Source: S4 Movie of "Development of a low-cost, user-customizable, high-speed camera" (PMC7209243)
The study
The authors build a standalone monochrome high-speed camera from off-the-shelf parts and a CMOS image sensor, mount it on microscopes, and try it on several recordings, including behaviours of the nematode Caenorhabditis elegans cultured on agar plates.

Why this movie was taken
It is one of a set of test recordings of worm behaviours, this one aimed at defecation. The paper says adult animals were filmed; the strain is not given for this movie (wild-type N2 and two GFP reporter strains were used in the study). It is a single greyscale transmitted-light view with no fluorescent marker. The paper lists a Nomarski microscope and a stereomicroscope without saying which was used here; the relief shading looks like Nomarski. Recorded at 211 frames per second and slowed to 30 for playback, about 7 times slower than life; about half of the frames in the file may be repeats. No clock or scale bar is shown; adults are about 1 mm long. The camera can add faint vertical stripe noise in low light or at high gain.

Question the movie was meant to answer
What can be seen of the worm's body movements and of defecation at this frame rate, and when and where do any changes occur?

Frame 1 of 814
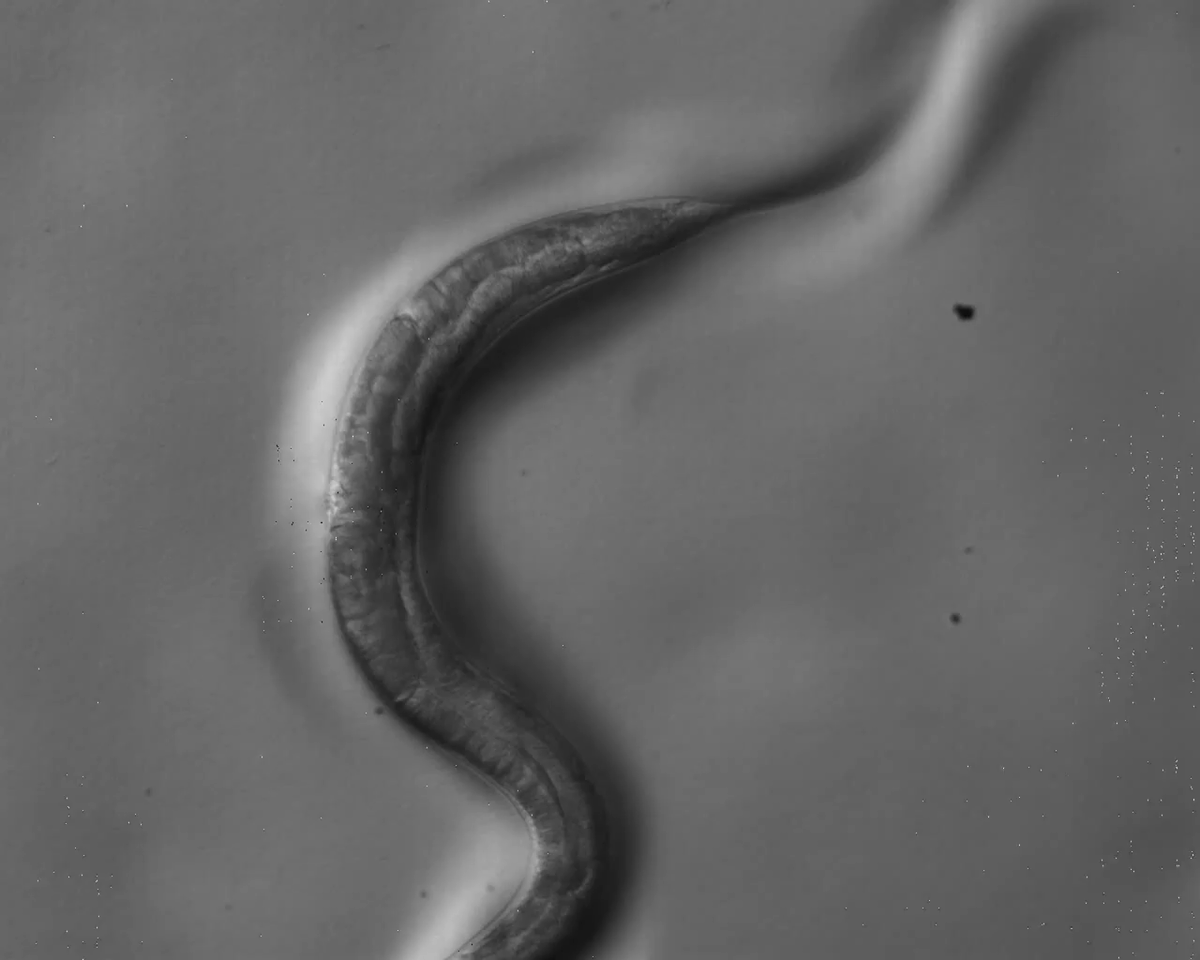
An adult *C. elegans* lies on agar, its posterior body tapering to the fine whip of the tail while its head lies out of view. Body-wall muscles run in four strips beneath the elastic cuticle, and the pressurised body cavity acts as their skeleton. Alternating dorsal and ventral contractions normally send bends along the body, so the worm crawls on its side. The body now holds one deep bend and a reverse bend further forward. The curving groove beyond the tail is probably the track pressed into the agar during forward crawling, though one frame cannot show motion.

Through the transparent cuticle, the granular intestine and what is probably gonad run side by side, the gonad suggested by its cell-like partitions. The intestine ends at the anus, just before the tail whip.

In other work, calcium waves in the intestine pace defecation roughly every 45–50 seconds in fed adults: posterior body muscles shorten, anterior ones follow, then enteric muscles, triggered by the neurons AVL and DVB, expel gut contents. The recording covers only seconds of life, so it can catch one cycle at most, and fast filming should separate its steps from crawling. No expelled material is visible by the anus, and nothing yet marks a contraction.

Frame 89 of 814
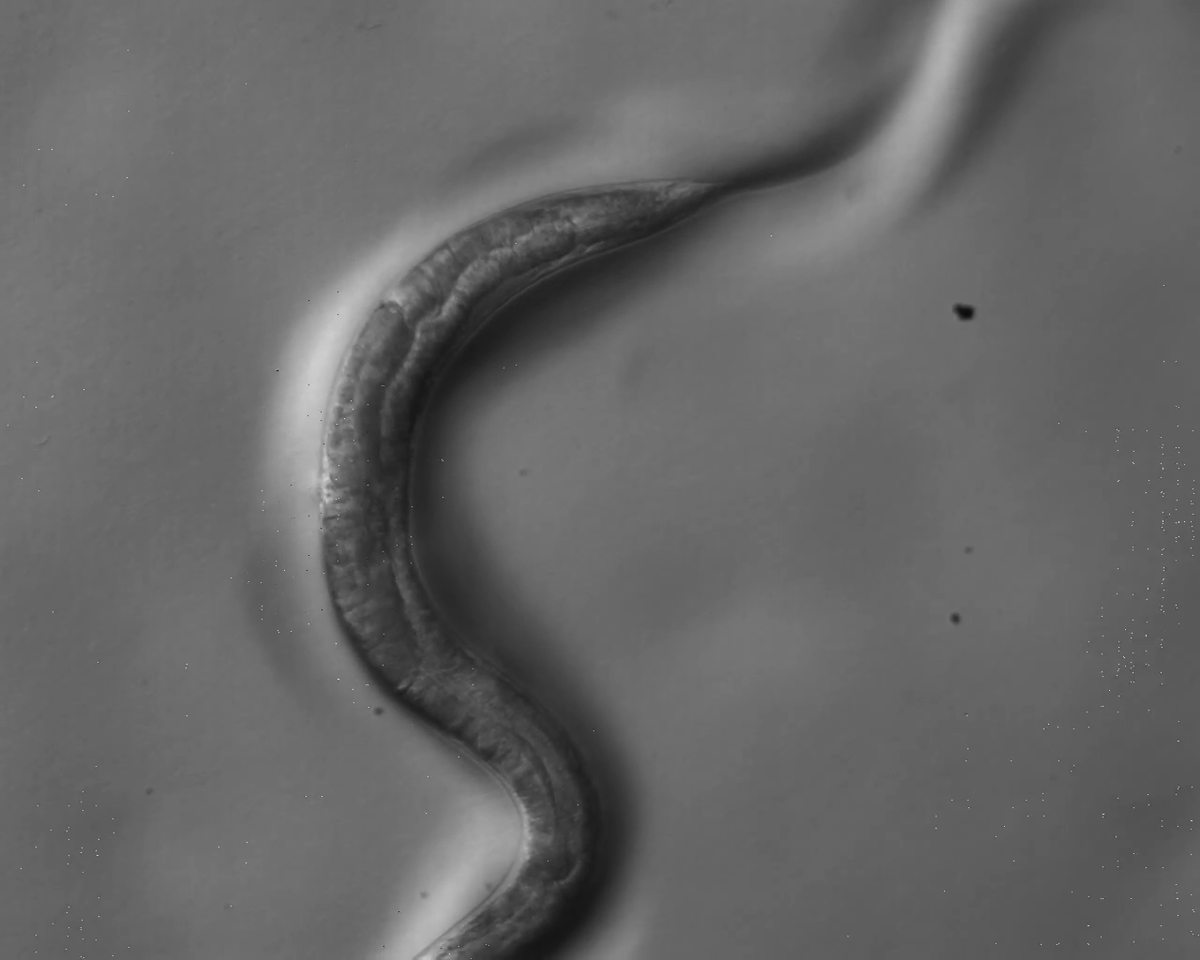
The worm begins a slow forward slide from near rest, while its posterior body lengthens slightly. The plate is shifted by about a quarter of a body width during this interval, so landmarks in the deep bend only appear to move tailward; measured against the groove and other agar marks, they move headward. The presumed gonad edge and tissue further forward advance by about a tenth of a body width, whereas tissue near the tail base hardly moves. The stretch between tail base and gonad edge therefore grows by 2–3%, the opposite of a posterior squeeze.

The slide starts gradually, after about a quarter of a second in which the worm is almost still. Anterior body-wall muscles starting a forward step would draw the front part ahead of the tail in this way. Relaxation of a posterior body that was already shortened when filming began would do so too, and so small a change cannot separate them. An internal boundary beside the intestine becomes more kinked, so soft organs may be sliding past one another as the body starts to move. No gut contents leave the anus.

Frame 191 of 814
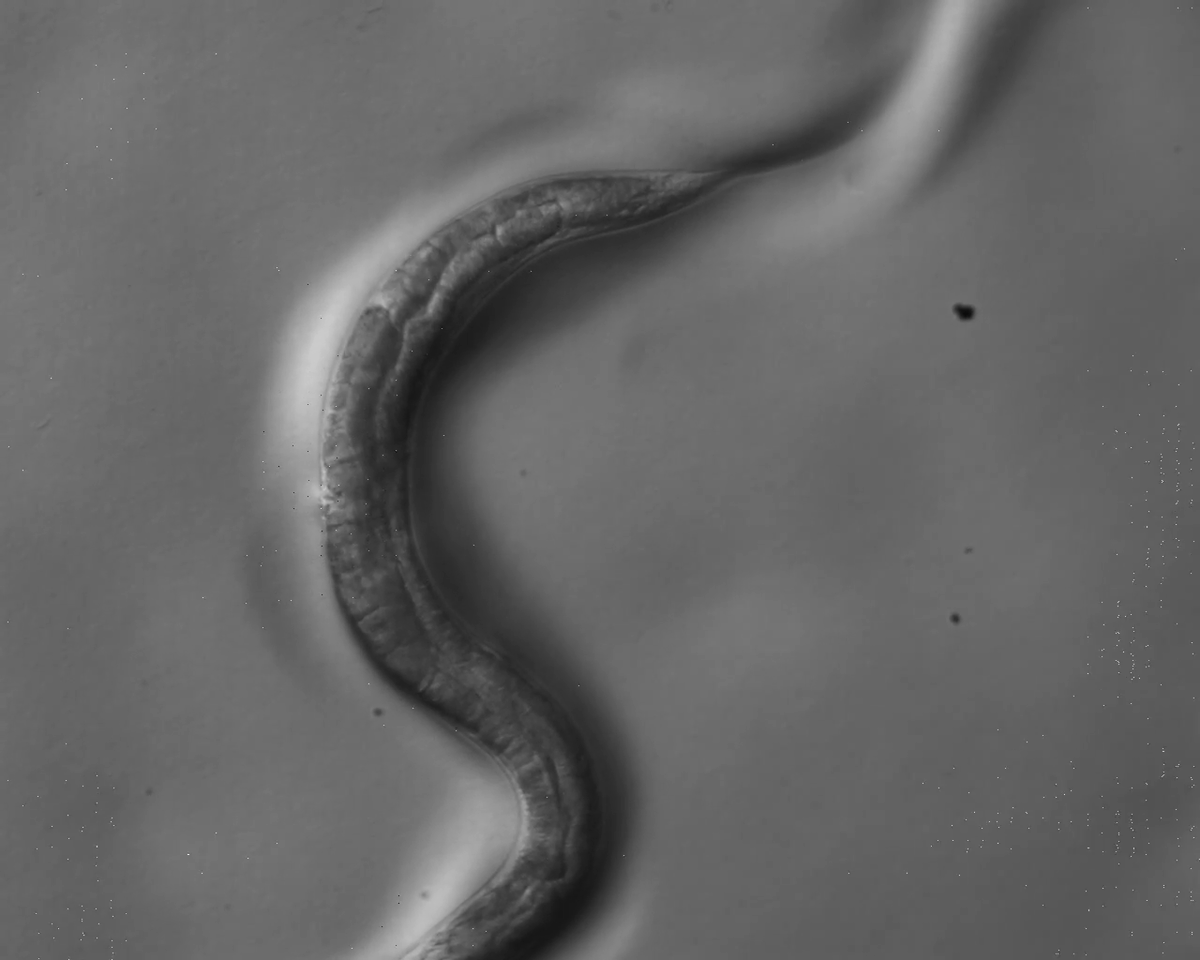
The worm lets its posterior body lengthen while its forward crawl gathers speed. The presumed gonad edge and tissue ahead of it slide headward by almost a third of a body width, measured against the agar, but tissue near the tail base advances by less than a tenth. The stretch between them therefore grows by about 6% in half a second, with the greatest extension closest to the tail. Tissue ahead of the gonad edge keeps its spacing, so the extension is confined to the posterior body. The plate also moves for the first two thirds of the interval, but that carries worm and groove together and cannot stretch the worm.

The boundary beside the intestine, still sharply kinked early on, straightens late in the interval, as soft organs would when lengthwise compression eases. Relaxing body-wall muscles, with recoil from the cuticle and pressurised body fluid, could produce this. A pull from anterior muscles starting to crawl could add to it. The posterior body may therefore have been shortened when filming began, as it is in the first stage of defecation, but the onset of such a contraction was not recorded. The head is out of view, so the anterior stage cannot be judged, and no expelled material is visible.

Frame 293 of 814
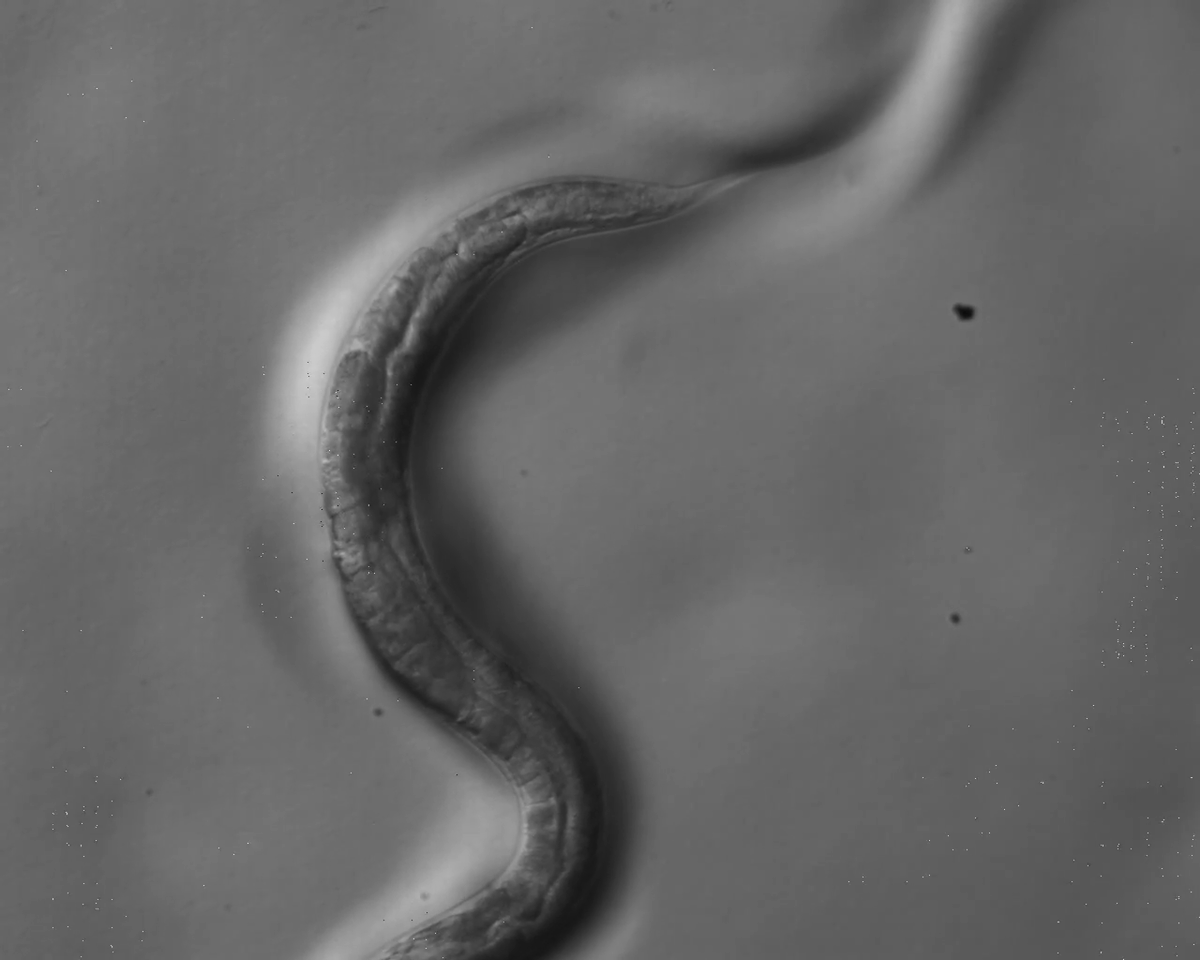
The worm now crawls forward at a steadily growing rate, and its posterior body goes on lengthening. Its gonad edge and a refractile spot on the outer margin of the bend, possibly the vulva, each slide headward by about 0.6 of a body width, with no pause at the start. The tail base follows by only about a third. The deep bend and the reverse bend ahead of it stay almost fixed relative to the agar. Such sliding through a stationary curve is what a travelling bend does: dorsal and ventral body-wall muscles contract in turn, segment after segment, and agar resists sideways slip. The tail whip lies in the groove, supporting the idea that the groove is the worm's own track.

The stretch between tail base and gonad edge grows by a further 6%, reaching about 15% more than at the start, whereas the spacing from gonad edge to spot is unchanged. The boundary beside the intestine straightens further. An extension this large and this local is more than a crawling adjustment usually needs, so the posterior body was probably contracted as filming began and is now relaxing. In other work, dorsal and ventral posterior muscles contract together in the first stage of defecation (PMC4657007). No gut contents leave the anus, so the rest of a cycle has not been seen.

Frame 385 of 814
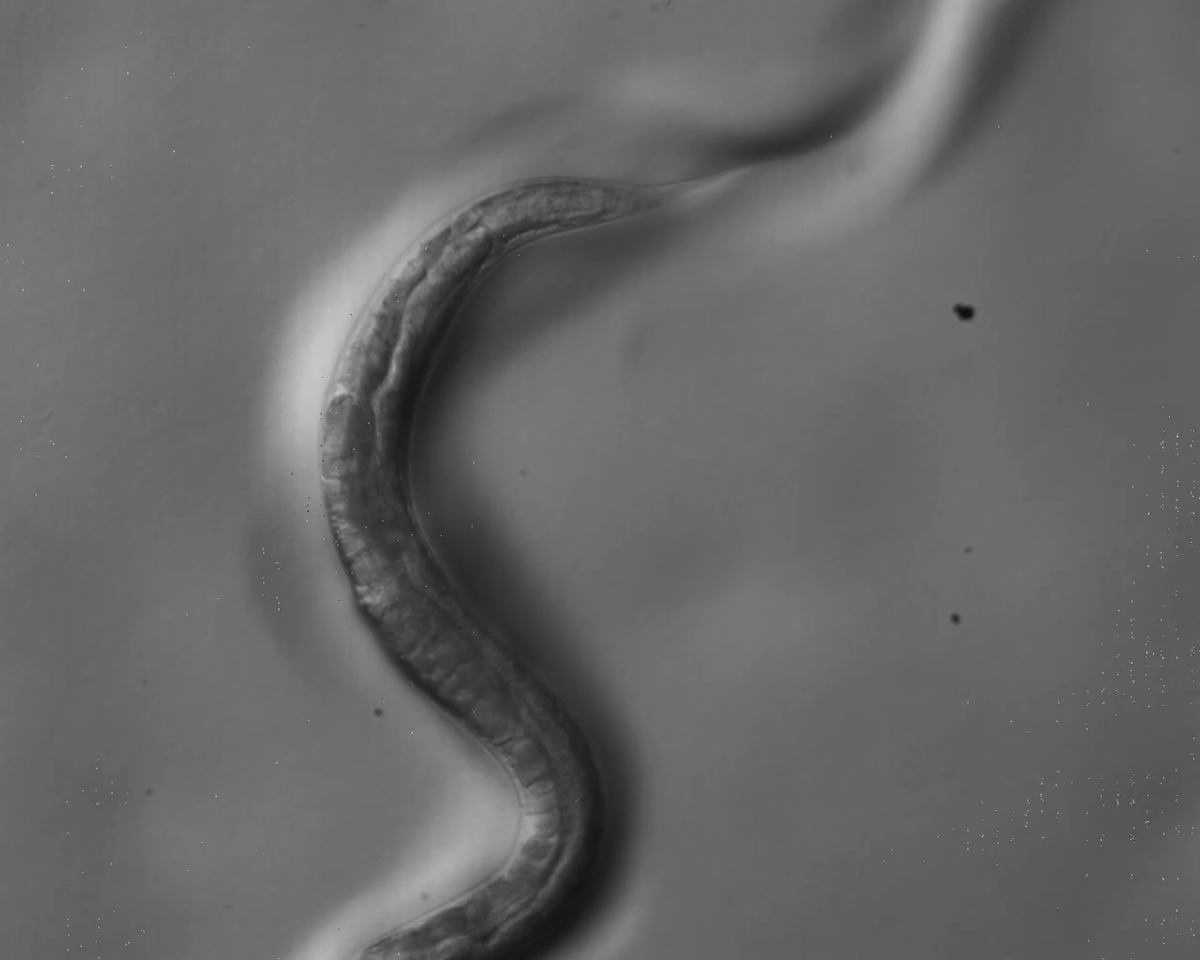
The worm is crawling forward still faster, and its posterior body completes most of its lengthening. The gonad edge and the refractile spot on the outer margin each advance headward by about two thirds of a body width, and the tail base by nearly half. Their pace rises by roughly a third to a half during the interval. The stretch between tail base and gonad edge grows by another 4%, so posterior relaxation continues but is slowing. The kink that remains in the boundary beside the intestine is carried along with the tissue.

The bends stay nearly fixed on the agar while the tail whip retraces the groove. The spot now forms a small bump on the body outline, which strengthens the guess that it is the vulva. If so, the outside of the deep bend is ventral: dorsal body-wall muscles are shortened there and ventral ones in the reverse bend ahead. As the spot leaves the deep bend for straighter body, dorsal muscles around it are probably relaxing before ventral muscles take over.

No gut contents emerge in this interval.

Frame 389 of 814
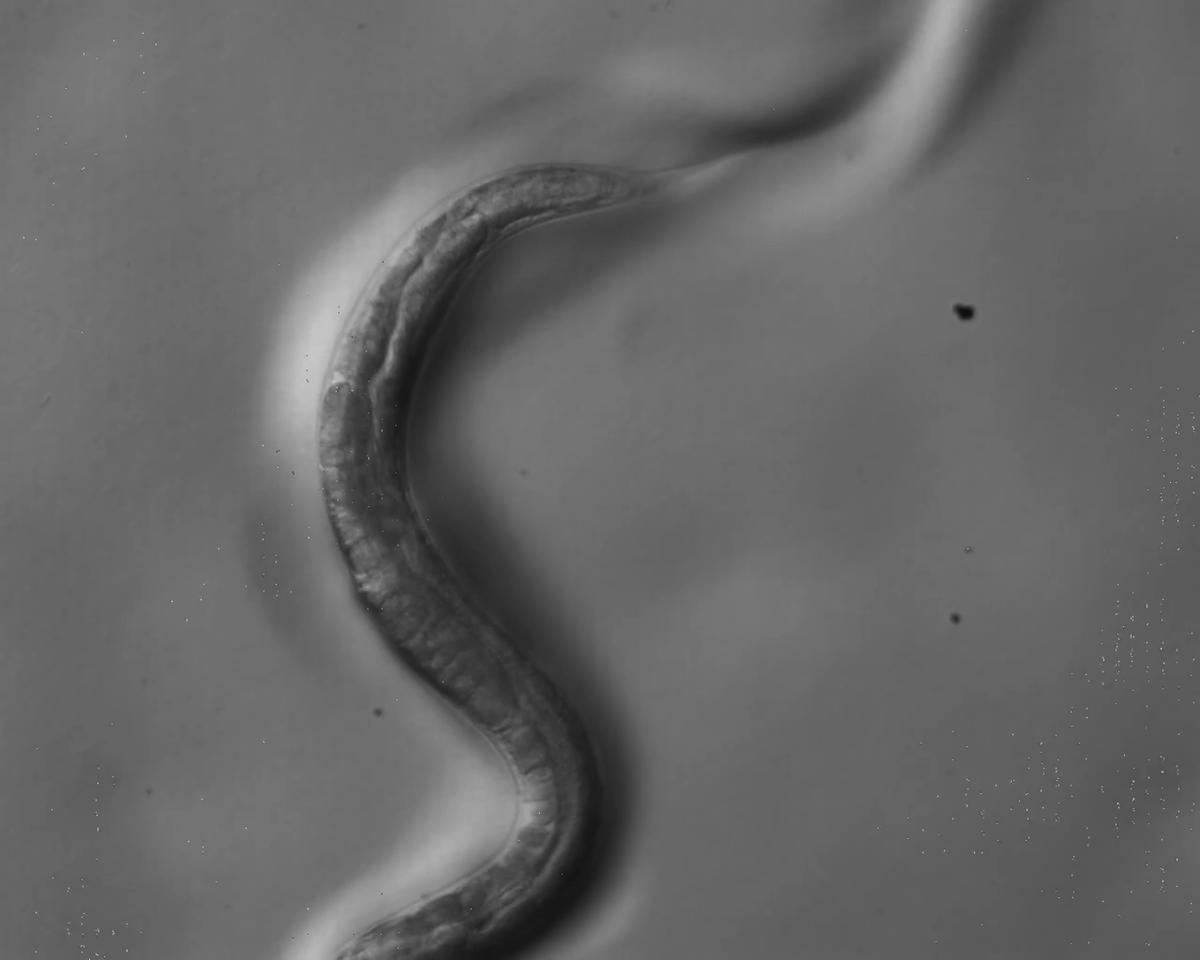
The worm shows no resolvable change of posture here. It was carried along with its agar, probably by a nudge to the plate or stage, in only one or two hundredths of a second. Its gonad edge, presumed vulva, intestinal kink and tail base all shift together by about a fifth of a body width, and the groove and surrounding agar marks go with them. A reversal would slide each segment along the body's curve and push the tail back down its track, whereas the tail base moves sideways, together with the groove. A posterior contraction would draw landmarks closer together, but their spacing and the kink look unchanged.

Forward crawling continues underneath, advancing the worm by only a few hundredths of a body width in this time. The dark specks stay put, so they are probably dust in the optics; the worm's own progress should be judged against the groove instead. No gut contents leave the anus.

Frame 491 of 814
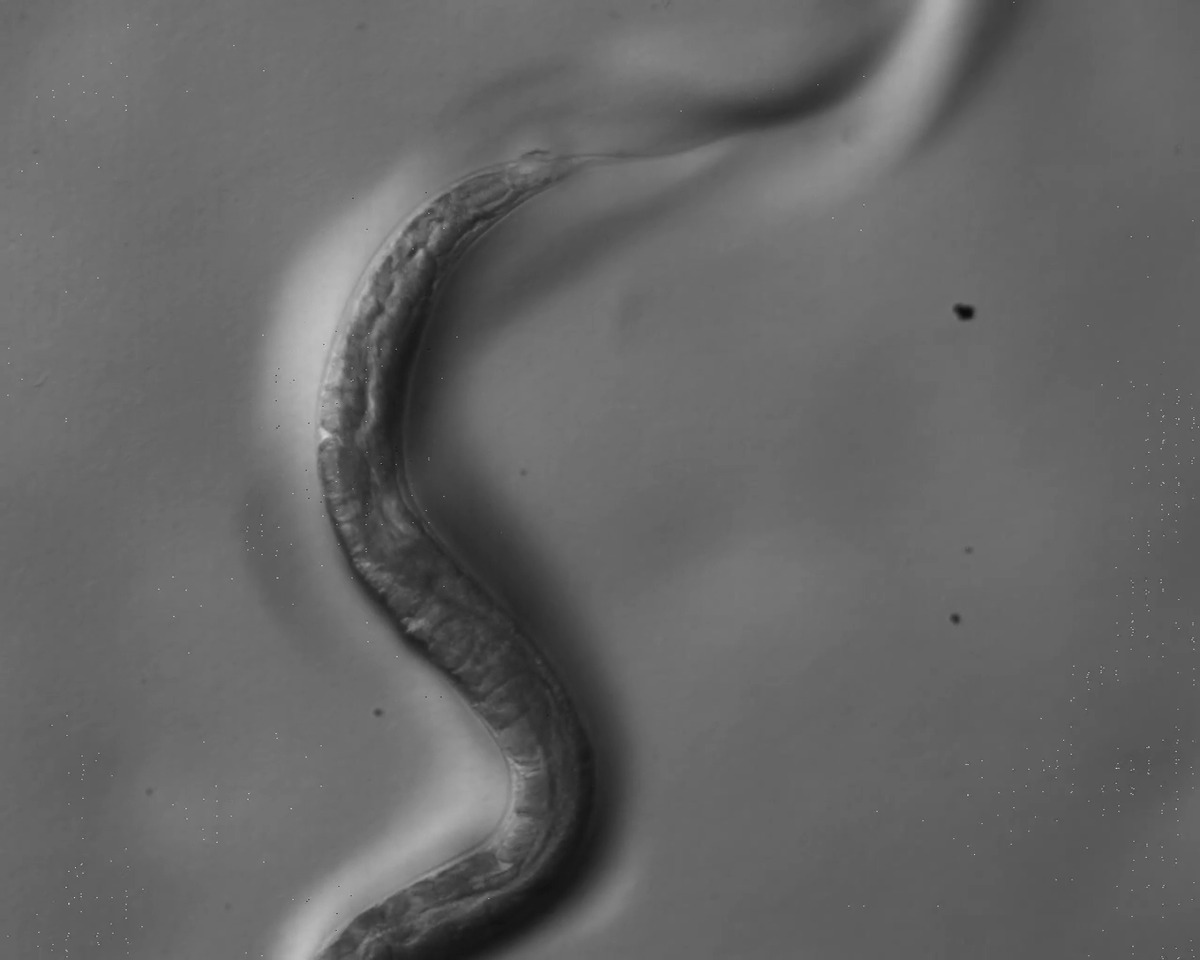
The worm opens its anus and begins to expel its gut contents. After almost a body width of further crawling, a hump with a dark refractile rim rises from the body outline just ahead of the tail whip, within about a hundredth of a second, and tissue beneath it brightens at once. It lies on the same margin as the presumed vulva, as the ventral anus should, which strengthens both identifications.

About a fifth of a second before the opening, the posterior body starts to shorten. The tail base doubles its headward speed while the gonad edge keeps crawling, and the stretch between them loses about 5%; the boundary beside the intestine wrinkles. When the anus opens, the gonad edge slows by about a third but does not stop. In other work, the neurons AVL and DVB release GABA, which excites the enteric muscles through the receptor EXP-1 (PMC9120479); these squeeze the posterior intestine while the anal depressor opens the anus. The drawn-up tail could reflect those muscles or posterior body-wall muscles.

The opening comes about 2.3 s after filming began with a shortened, then relaxing, posterior body. In other work the posterior contraction peaks about 2.5 s before the anterior contraction with which expulsion coincides (PMC9120479), so that early state was probably the first defecation stage. The hump could still include everted anal tissue.

